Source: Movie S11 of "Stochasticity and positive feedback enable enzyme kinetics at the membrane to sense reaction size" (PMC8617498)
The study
The authors reconstitute soluble signalling enzymes, with no cells, on flat supported lipid bilayers on glass and follow the reactions by fluorescence imaging. Thin chromium lines divide parts of the bilayer into corrals; lipids diffuse within a corral but cannot cross the lines. All regions share the same solution above.

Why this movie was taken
It follows two opposing enzymes acting together, the kinase PIP5K (10 nM, turns PI(4)P into PI(4,5)P2) and the phosphatase OCRL (700 nM, does the reverse). The membrane starts with 2% of each lipid in DOPC. Enzymes, ATP and lipid sensors are injected together. Yellow is Alexa488-PLCδ PH, which binds PI(4,5)P2; blue is Cy3-DrrA, which binds PI(4)P (20 nM each). TIRF imaging. One field: unrestricted bilayer at upper left, 2 × 2 µm corrals at lower left, 5 × 5 µm corrals at right; dark lines are the barriers. Ten frames; the printed clock runs from 00:00 to 01:30 (units not labelled, probably min:s). Scale bar 10 µm.

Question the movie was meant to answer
How does the lipid composition of each membrane region change over time when both enzymes are present?

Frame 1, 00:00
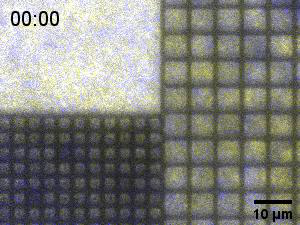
This is a two-enzyme lipid cycle without a cell. PIP5K uses ATP to phosphorylate PI(4)P to PI(4,5)P2, and OCRL removes that phosphate, so together they interconvert a fixed pool of lipid. Both enzymes come from the shared solution, bind the bilayer, turn over lipids and leave. Other work shows that PIP5K binds its own product, so PI(4,5)P2 recruits more kinase: a positive feedback. The 70-fold excess of OCRL probably offsets the kinase's advantage.

Because lipids cannot cross the chromium lines, each corral is a separate reaction vessel with the same starting chemistry. A 2 µm corral should still hold about 10^5 molecules of each phosphoinositide per leaflet, so chance differences would come mainly from the few enzymes arriving, not from lipid number. The experiment asks whether membrane size alone changes the outcome.

At 00:00 neither lipid dominates. The PLCδ PH and DrrA sensors are both bound on the open bilayer and in both corral sizes, consistent with the equal 2% start. Some 5 µm corrals lean slightly toward one sensor, but in so noisy an image this is not yet evidence of divergence. The 2 µm corrals are dimmer, probably because metal masks more of their area, so sensor balance is the safer readout than brightness.

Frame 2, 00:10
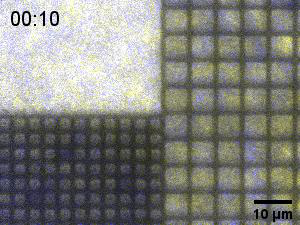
The kinase and phosphatase have not yet pushed any membrane region to one lipid. PLCδ PH and DrrA still share the open bilayer and both corral sizes at almost the same levels as at 00:00, so PI(4,5)P2 and PI(4)P coexist everywhere. Either few enzymes have landed since injection, or phosphorylation and dephosphorylation nearly cancel; sensor balance reports only the net result and cannot separate these. Because both sensors hold their levels, slow sensor loading is not an obvious part of the picture at this stage.

Most of the small leanings among 5 µm corrals persist from 00:00, such as a PLCδ PH-rich one near the upper right, although a few changed, including one toward the lower right that went from favouring PLCδ PH to favouring DrrA. The spread between corrals has not grown. Lasting leanings of constant size are probably fixed unevenness in bilayer or illumination, since lipids diffusing at a typical 1–3 µm²/s would mix across 5 µm within several seconds. If positive feedback is operating, it has not yet amplified any difference.

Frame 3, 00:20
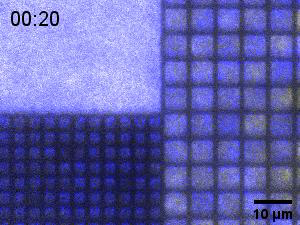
The phosphatase is now ahead across the whole membrane. Between 00:10 and 00:20 the balance swung toward DrrA on the open bilayer and in every corral, so OCRL is probably removing phosphate from PI(4,5)P2 faster than PIP5K adds it. PLCδ PH fell as DrrA rose, roughly halving in the 2 µm corrals, so slow DrrA loading alone would not explain the swing, though image scaling could exaggerate it. A shift shared by separate compartments points to a common cause, such as abundant OCRL arriving from the shared solution, rather than chance.

The regions are not equally far along. The open bilayer is fairly even and keeps more PLCδ PH, while the 2 µm corrals are most strongly DrrA-biased. A few 5 µm corrals, mainly toward the right, retain more PLCδ PH than their neighbours; one at the lower right had this bias at 00:10. These may be corrals where early kinase landings, reinforced by PI(4,5)P2 feedback, are resisting OCRL, but whether the differences last is still open.

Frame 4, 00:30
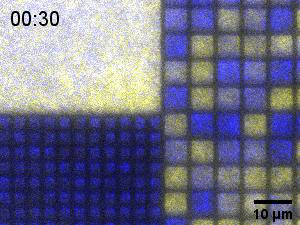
Membrane regions sharing one solution are now heading to different fates. Among the 40 fully visible 5 µm corrals, about a quarter have become PLCδ PH-rich, often beside direct neighbours in another quarter that are strongly DrrA-rich, with the rest still mixed. This far exceeds the earlier flicker, and the lack of spatial order argues against a solution gradient. Chance differences in kinase landing are probably being amplified by PI(4,5)P2 feedback where PIP5K gains a foothold, while OCRL clears PI(4,5)P2 elsewhere. Every corral leaned toward DrrA at 00:20, so the PLCδ PH-rich ones have all crossed back. The few that had kept most PLCδ PH are not DrrA-rich now, so early state may bias the outcome without fixing it.

The open bilayer has also reversed its PI(4)P lean. Its upper left is only back near the starting balance, while the membrane toward its lower right has gone beyond it to favour PI(4,5)P2. The 2 µm corrals stay DrrA-biased, perhaps because each receives too few kinases to start feedback before OCRL removes the PI(4,5)P2 that would retain them.

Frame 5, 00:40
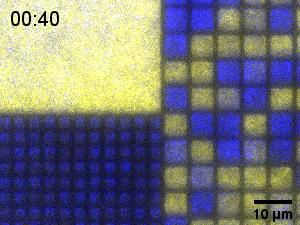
The 5 µm corrals are behaving like two-state switches: those already committed hold their state, while mixed ones are resolving in either direction. In the column nearest the open bilayer, one mixed corral became PLCδ PH-rich and another DrrA-rich, and no clearly committed corral crossed over. Once PI(4,5)P2 is abundant, it probably keeps PIP5K bound against OCRL; once it is depleted, newly landed kinases leave before re-establishing it. A few corrals remain mixed, probably near the tipping point.

The open bilayer has moved well toward PI(4,5)P2, with some mixed membrane left toward the upper left. PLCδ PH rose and DrrA fell by similar amounts from one side to the other, with the lower right simply keeping its lead. That is not a front invading from one zone: lipids at 1–3 µm²/s diffuse only about 6–11 µm in ten seconds (if the clock is min:s), and in other work bound PIP5K moves more slowly still, at about 0.15 µm²/s (PMC9470164). Kinase probably took hold at many sites at once. The 2 µm corrals remain DrrA-biased, so under one solution, confinement size is associated with opposite outcomes.

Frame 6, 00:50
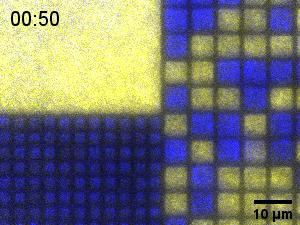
The undecided 5 µm corrals are nearly all committing, and they mostly follow the bias they already had. Three mixed corrals that leaned toward DrrA have become DrrA-rich, while near-balanced ones with relatively more PLCδ PH have tipped to PI(4,5)P2. This fits a tipping point: a corral holding somewhat more PI(4,5)P2 probably retains PIP5K long enough to outpace OCRL, and one holding less loses its kinase. Chance seems to matter most while a corral is near balance; one still-mixed corral toward the right has drifted slightly back from its DrrA lean.

No clearly committed corral reversed, so both states persist although both enzymes presumably keep landing from the shared solution. The fully visible 5 µm corrals are now split roughly evenly between the two fates.

The open bilayer continues toward PI(4,5)P2 throughout, with the mixed upper left catching up on the rest rather than being overrun by a visible front. The 2 µm corrals stay DrrA-biased, with no sign of kinase takeover.

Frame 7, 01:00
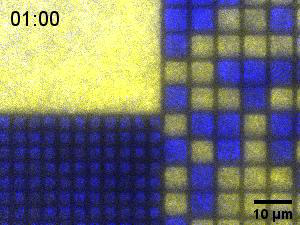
The last clearly undecided 5 µm corral has tipped to PI(4,5)P2. This is the mixed one toward the right, which leaned to DrrA before drifting back. PIP5K can therefore still win after a PI(4)P-leaning start, so early bias shifts the odds without fixing the fate. A 5 µm corral should start with roughly 7 × 10^5 copies of each lipid, so converting much of its PI(4)P within ten seconds (if min:s) means tens of thousands of net phosphorylations per second. A few stray kinases could hardly manage that, so PI(4,5)P2 probably recruited many more PIP5K molecules once the balance tipped. In other work, crowded PIP5K also dimerises on the membrane, raising its catalytic efficiency about 20-fold (PMC9470164).

Every committed corral kept its state, giving about 23 PLCδ PH-rich to 17 DrrA-rich among the fully visible ones. A few PLCδ PH-rich ones near the top have a weaker bias than the rest but are on the same side. Opposite states persist side by side, so both appear self-sustaining on this timescale.

The open bilayer is PI(4,5)P2-rich and still gaining slightly, with traces of mixed membrane at its upper left, and the 2 µm corrals stay DrrA-biased.

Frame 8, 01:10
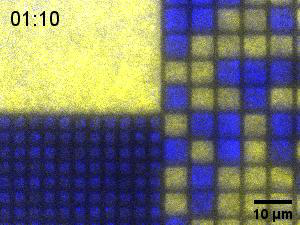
Both lipid states are holding, with no clear switch in any region. All 40 fully visible 5 µm corrals keep their fate (still about 23 PLCδ PH-rich to 17 DrrA-rich), and small brightness changes within them are no larger than earlier flicker. The open bilayer stays PI(4,5)P2-rich with faint mixed patches, and none of the 2 µm corrals has escaped its PI(4)P bias.

A steady sensor balance need not mean that the chemistry has stopped. OCRL needs no ATP, so if only the kinase had failed, PI(4,5)P2 should be falling in the PLCδ PH-rich corrals. Its persistence suggests that retained PIP5K keeps replacing what OCRL removes, although loss of both activities could look the same.

The PLCδ PH-rich corrals near the top with the weakest bias have neither advanced nor reverted clearly. They differ from the others by little more than flicker, so they are probably the low end of one PI(4,5)P2-rich state rather than a separate, half-converted state. Ten more clock units cannot exclude rare switching.

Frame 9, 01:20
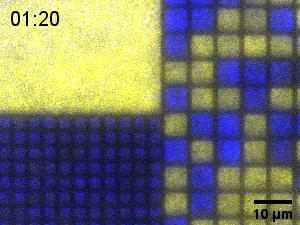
The two-enzyme system is still holding both states. All 40 fully visible 5 µm corrals keep their fate (about 23 PLCδ PH-rich to 17 DrrA-rich), the open bilayer remains PI(4,5)P2-rich, and the 2 µm corrals keep their PI(4)P bias. Most 5 µm corrals committed within 10–20 clock units, and those settled by 00:50 have now held for 30, so leaving a state is evidently much slower than entering it.

A few DrrA-rich corrals toward the right have dimmed slightly, but PLCδ PH has not risen there. PIP5K turning PI(4)P into PI(4,5)P2 should raise that signal, so this is more likely a local sensor or imaging change than early kinase takeover.

Opposite states persist a barrier's width apart, so exchange through the shared solution is too weak to synchronise neighbours. The open bilayer has no barriers and shows no lasting PI(4)P-rich domain, so mobile lipids and bound kinase may help to even out local differences there, a route closed to corrals.

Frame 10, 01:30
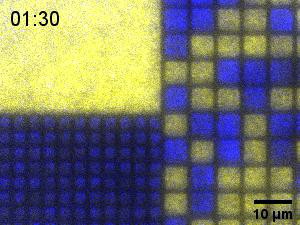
The system ends with both lipid states maintained. All 40 fully visible 5 µm corrals keep their fate (about 23 PLCδ PH-rich, 17 DrrA-rich), the open bilayer stays PI(4,5)P2-rich, and the 2 µm corrals keep their PI(4)P bias. Small changes among the PLCδ PH-rich corrals near the top are within flicker and show no continuing conversion.

Outcome therefore tracks membrane size under one solution. If a single chance kinase foothold per unit area sufficed, the 5 µm result predicts roughly ten PI(4,5)P2-rich corrals among the 77 small ones; none is evident. Confinement may instead weaken the kinase itself: in the paper's kinase-alone movie, 5 µm corrals reach half-conversion about 2.3 times later than the open bilayer and at scattered times, whereas in its OCRL-alone movie both keep pace. PIP5K feedback probably builds up less well where few kinases share a membrane, letting size-indifferent OCRL win. Several kinases may also need to accumulate together, and reduced usable area near the metal could contribute. The movie shows fates holding for tens of clock units, not that they are permanent.

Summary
PIP5K phosphorylates PI(4)P to PI(4,5)P2 and OCRL reverses this, so the two enzymes compete over one lipid pool in each membrane region. Other work shows that PIP5K binds its product cooperatively and dimerises on the membrane, a positive feedback that can make competition with OCRL two-state in 5 µm corrals (PMC9470164) and probably drives what follows. From 00:00 to 00:10 both lipids coexisted everywhere. By 00:20 every region leaned toward PI(4)P, probably because OCRL acted before kinase feedback took hold. At 00:30 the 5 µm corrals diverged, while the open bilayer swung back toward PI(4,5)P2, which dominated it by 00:50. The last clearly undecided corral tipped to PI(4,5)P2 between 00:50 and 01:00, leaving about 23 PI(4,5)P2-rich and 17 PI(4)P-rich. The 2 µm corrals stayed PI(4)P-biased. No committed region visibly reversed by 01:30. PI(4,5)P2 probably retains PIP5K where abundant, while OCRL keeps it scarce elsewhere; the enzymes themselves were not imaged.

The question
Composition diverged according to membrane size. After a shared PI(4)P lean (00:20), the open bilayer became PI(4,5)P2-rich, the 2 µm corrals remained PI(4)P-biased, and individual 5 µm corrals went either way, neighbours often oppositely (00:30–01:00). These states held through 01:30. The movie answers the question clearly for the direction and timing of change: 00:20, 00:50 and 01:30 show it best. It answers only partly for amounts and cause, because sensor balance is not calibrated lipid density, enzyme binding is unseen, and this is one field. Permanence is untested, and metal-edge effects in small corrals are not excluded.

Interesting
1. Every region passed through a PI(4)P lean at 00:20, and many then reversed. OCRL may lead until PIP5K feedback engages. Moderate confidence: PLCδ PH fell as DrrA rose, which slow DrrA loading alone would not explain, but display scaling could exaggerate the swing. Test with calibrated sensors, pre-equilibrated, and labelled enzymes.

2. About 23 of 40 larger corrals became PI(4,5)P2-rich, but none of 77 small ones; independent single footholds per area predict about ten. In the paper's kinase-alone movie, 5 µm corrals reach half-conversion about 2.3 times later than the open bilayer, while with OCRL alone both keep pace. Confinement may therefore slow the kinase selectively, or several kinases may be needed together. The shortfall is fairly secure, the mechanism less so. Earlier work under other conditions reported the opposite case, fluctuations driving PI(4,5)P2 takeover where the bulk went to PI(4)P (PMC9470164), so the direction is not universal. Test with intermediate sizes, varied metal edge at equal area, single-kinase counting and a feedback-deficient PIP5K.

3. The five 5 µm corrals with most PLCδ PH at 00:20 all became PI(4,5)P2-rich, and across all 40 the 00:20 balance predicted fate moderately, though many others crossed over. A greater PLCδ PH share at 00:00 or 00:10 did not favour PI(4,5)P2, so the bias may arise with early kinase landings. Low to moderate confidence: one field, one run, and the comparison was chosen afterwards. Test by resetting and repeating the reaction in the same corrals: chance should reshuffle fates, fixed differences should repeat them.

